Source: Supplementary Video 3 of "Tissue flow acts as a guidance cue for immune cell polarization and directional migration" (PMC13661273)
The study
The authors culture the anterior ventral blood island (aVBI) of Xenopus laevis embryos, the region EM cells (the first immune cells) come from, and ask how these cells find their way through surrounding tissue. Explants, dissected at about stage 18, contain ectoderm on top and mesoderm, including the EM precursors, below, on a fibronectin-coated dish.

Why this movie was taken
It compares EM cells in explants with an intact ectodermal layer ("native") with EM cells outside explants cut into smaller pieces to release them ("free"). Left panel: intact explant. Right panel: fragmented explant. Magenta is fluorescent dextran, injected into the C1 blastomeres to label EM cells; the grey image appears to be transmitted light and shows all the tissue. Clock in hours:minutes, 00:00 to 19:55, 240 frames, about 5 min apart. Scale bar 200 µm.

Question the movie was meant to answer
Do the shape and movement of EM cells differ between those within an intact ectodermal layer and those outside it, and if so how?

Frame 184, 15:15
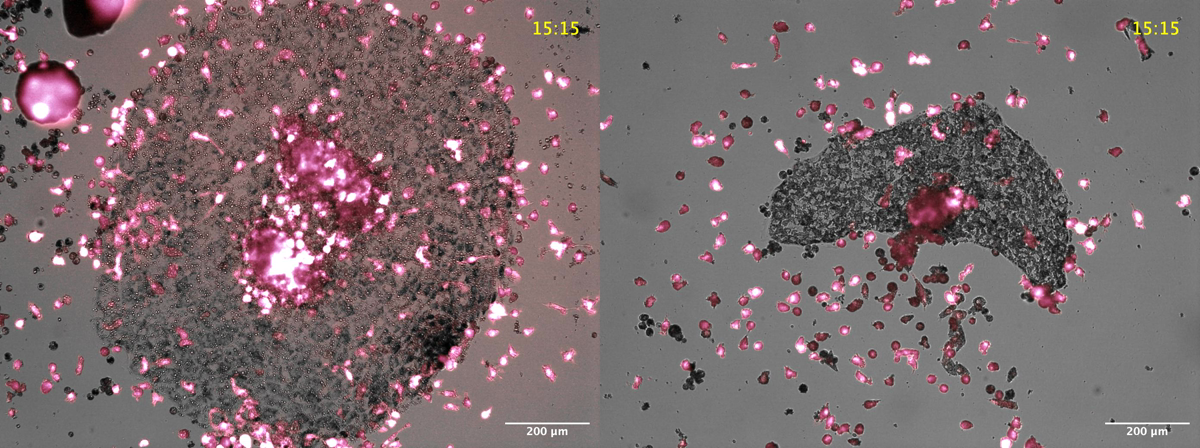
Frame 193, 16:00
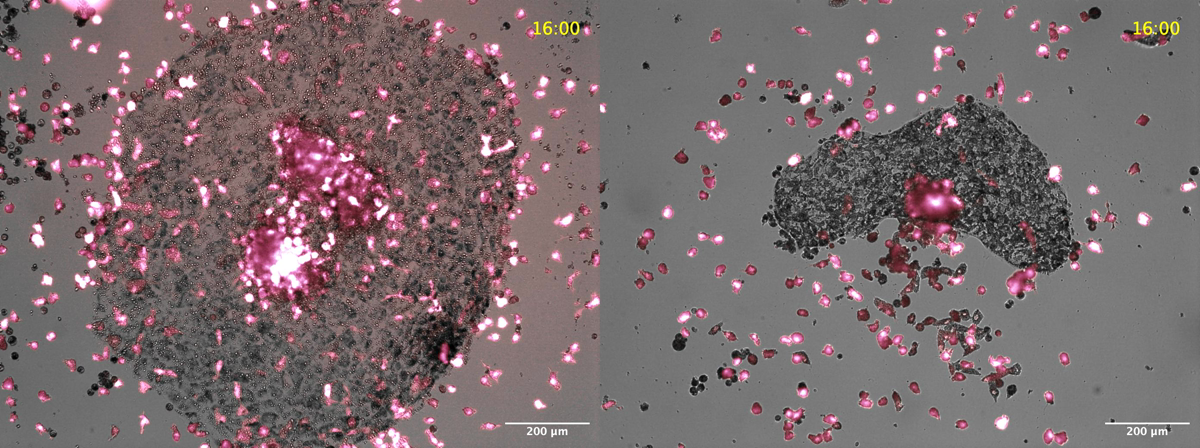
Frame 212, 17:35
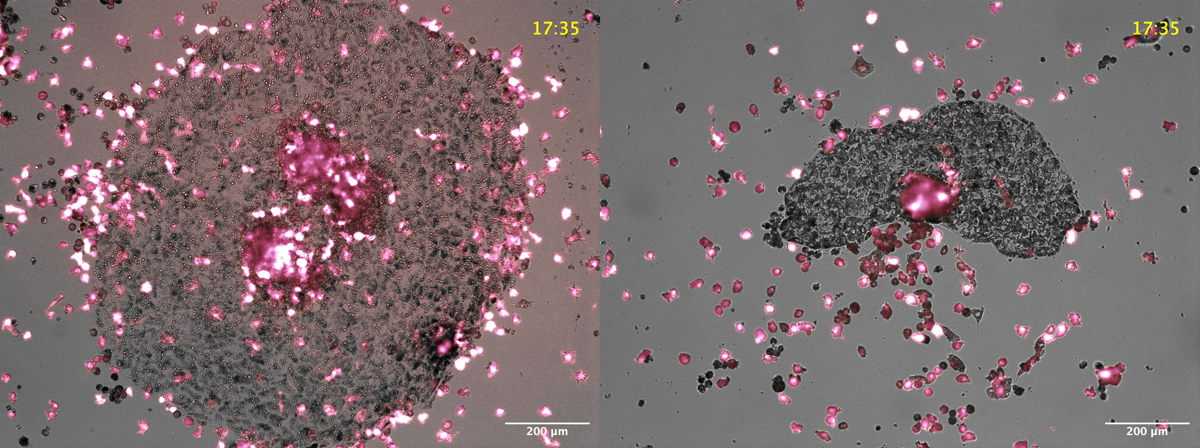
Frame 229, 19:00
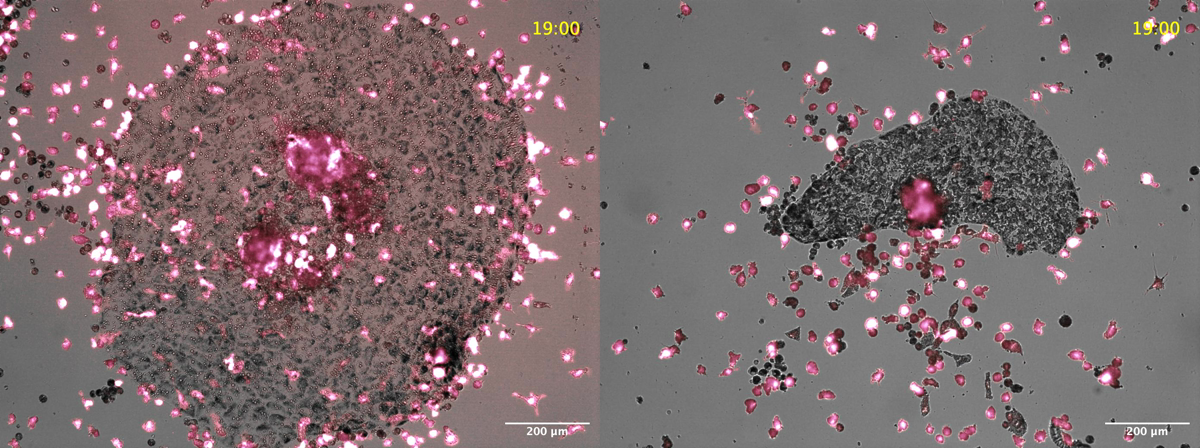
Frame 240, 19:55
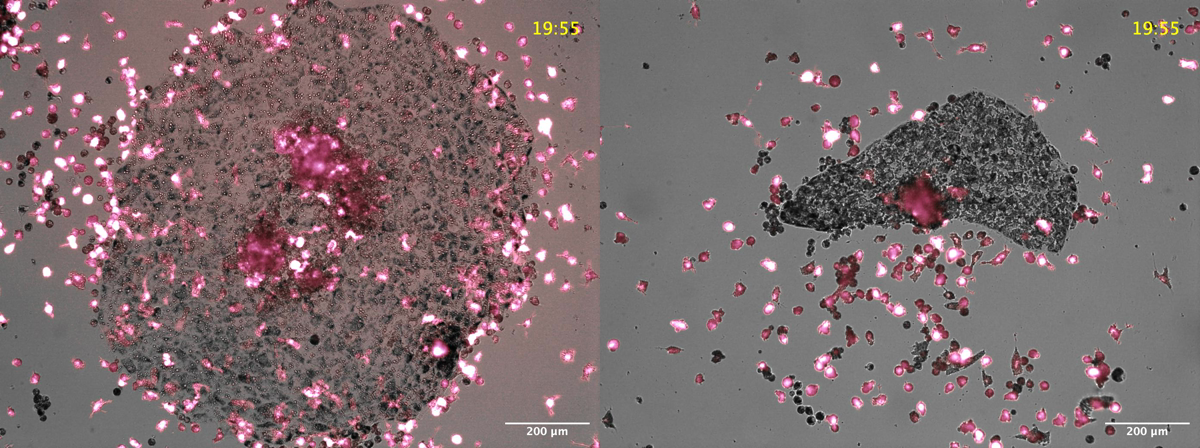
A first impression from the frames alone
The fragment's sheet becomes an exclusion zone that free EM cells touch but do not visibly repopulate. Seen: after about 15:15 the fragment's sheet is nearly free of labelled cells apart from its core, although many labelled cells lie against its upper edge, corners and notch. The intact sheet still holds many labelled cells beneath and just inside its rim. Inference: beyond simple loss, the boundary may work one way in the fragment, perhaps because its thinner sheet sits too tightly on the dish to leave a gap. Loss of mesodermal matrix beneath the sheet or weaker ectodermal cues could also explain this.

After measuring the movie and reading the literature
A sheet empties but its edge stays open
In one small piece of frog embryo tissue, labelled immune cells became sparse and did not build up again, yet about ten free cells were seen crawling back under its edge and nine of the ten then moved closer to its centre, so the edge is not closed.

Tests that matter most are missing: entry per contact was not hand-scored in both sheets (the intact margin was too crowded), the gap under the sheet cannot be imaged from this movie, and no other opened movie (0 of 4) holds a comparable fragment. Everything below is one fragment.

The first reader saw a fragment sheet nearly free of labelled cells after about 15:15, and suggested a one-way boundary. The emptiness is real and does not recover: labelled cells more than 25 µm inside fell from 3.3 to 0.3-0.5 per 10^4 µm², while the intact sheet held about 2.1-2.3.

The edge is not closed. Going frame by frame from 184 to 240 around most of the perimeter, I scored ten entries; in eight the cell was first seen at or outside the edge, and in two the outside origin is inferred. Automated counting gave 8 entries in 106 contacts for the fragment and 26 in 288 for the intact sheet. Against full openness, entries per outside cell-hour fell from 0.41 to 0.17 in the fragment and were 0.30 in the intact sheet late on, so a partial barrier remains possible. Automated exits exceeded entries in both sheets. Some entrants dim under the sheet and the panel's magenta floor is clipped, so stills overstate the emptiness.

Nine of ten marked entrants ended nearer the core, though none of the last marks lies inside it. Among automatic tracks at least 45 µm deep, 20 of 28 moved inward late (-0.41 µm/min), against 8 of 48 earlier (+0.48). With cells from 15 µm depth included, the late drift is -0.10 and not distinguishable from zero; the intact sheet stayed outward throughout. The fragment's tissue was then almost still, so cells were not simply carried. But the intact sheet's tissue was also almost still while its cells moved outward, so loss of flow does not explain the turn. A near-empty interior with many cells outside gives net inward movement without guidance, and I think that likelier.

My inference is that a small sheet loses cells faster than they are replaced. The authors say that fragments give cells less time in the ectoderm, and that free cells flatten once inside; they tracked native cells only to the edge. I found no report of the depletion curve, the entry counts or the inward movement, but the figure images were not supplied and the Reporting Summary was not opened.

The exclusion-zone claim should be dropped. Re-entry is seen; its cause and any guidance are untested.

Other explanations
1. Strict exclusion or one-way edge: contradicted by 10 hand-scored entries and 8 automated ones. About 3%.
2. Partial barrier: NOT excluded. Entries per outside cell-hour fell from 0.41 to 0.17 in the fragment and are below the intact sheet's 0.30 late on; entry per contact, 7.5% v 9.0%, shows little difference. About 30%.
3. Optical hiding: some entrants dim under the sheet and the magenta floor is clipped, but cells were readily seen there at f120-150. A contributor; about 10% as main cause.
4. Smaller area crossed sooner, with falling supply: fits, and the authors say fragments give less time in the ectoderm. Supply not measured. About 65% as main cause.
5. Inward movement carried by tissue: fragment flow is -0.01 to +0.03 µm/min in f184-240 against cells at -0.3 to -0.46. About 10%.
6. Inward movement from geometry and sampling (few residents, mostly new entrants, core as sink): the leading account, about 65-70%. No simulation was run.
7. Attraction to the core, matrix loss, weaker ectodermal cues, tight seal: untested.

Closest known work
PMC13661273 (opened; source paper, the only paper opened and the nearest known): same movie; outward EM cell movement guided by ectodermal flow; peer-review reply on less time in small sheets and flattening once inside. Left as new: the late depletion numbers, the counted re-entries, and the depth-dependent inward movement in one fragment.
Not opened, search results only, so no claim rests on them: PMC8735623 (Drosophila macrophage invasion of a tissue barrier), PMC9271085 (macrophage invasion), PMC9686117 (neutrophil reverse migration), PMC13607135 (Xenopus primitive myeloid cells).

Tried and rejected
Loose first mask replaced by a tighter one with temporal median; it still bridges clumps in the notch, so the notch was excluded from automated counts. Automated crossings miss hand-seen entries and include doubtful ones. The automatic core position wandered, so a fixed centre was used for late frames. Bootstrap intervals treat tracks as independent although one cell can give several. Flow loss as the cause of the inward turn was dropped, since the intact sheet's flow also fell to near zero while its cells moved outward. My earlier statement that six entrants reached the core margin was too strong: last marks lie 83-147 µm from the core centre. Stage drift, random-walk simulation and hand scoring of the intact margin were not done.

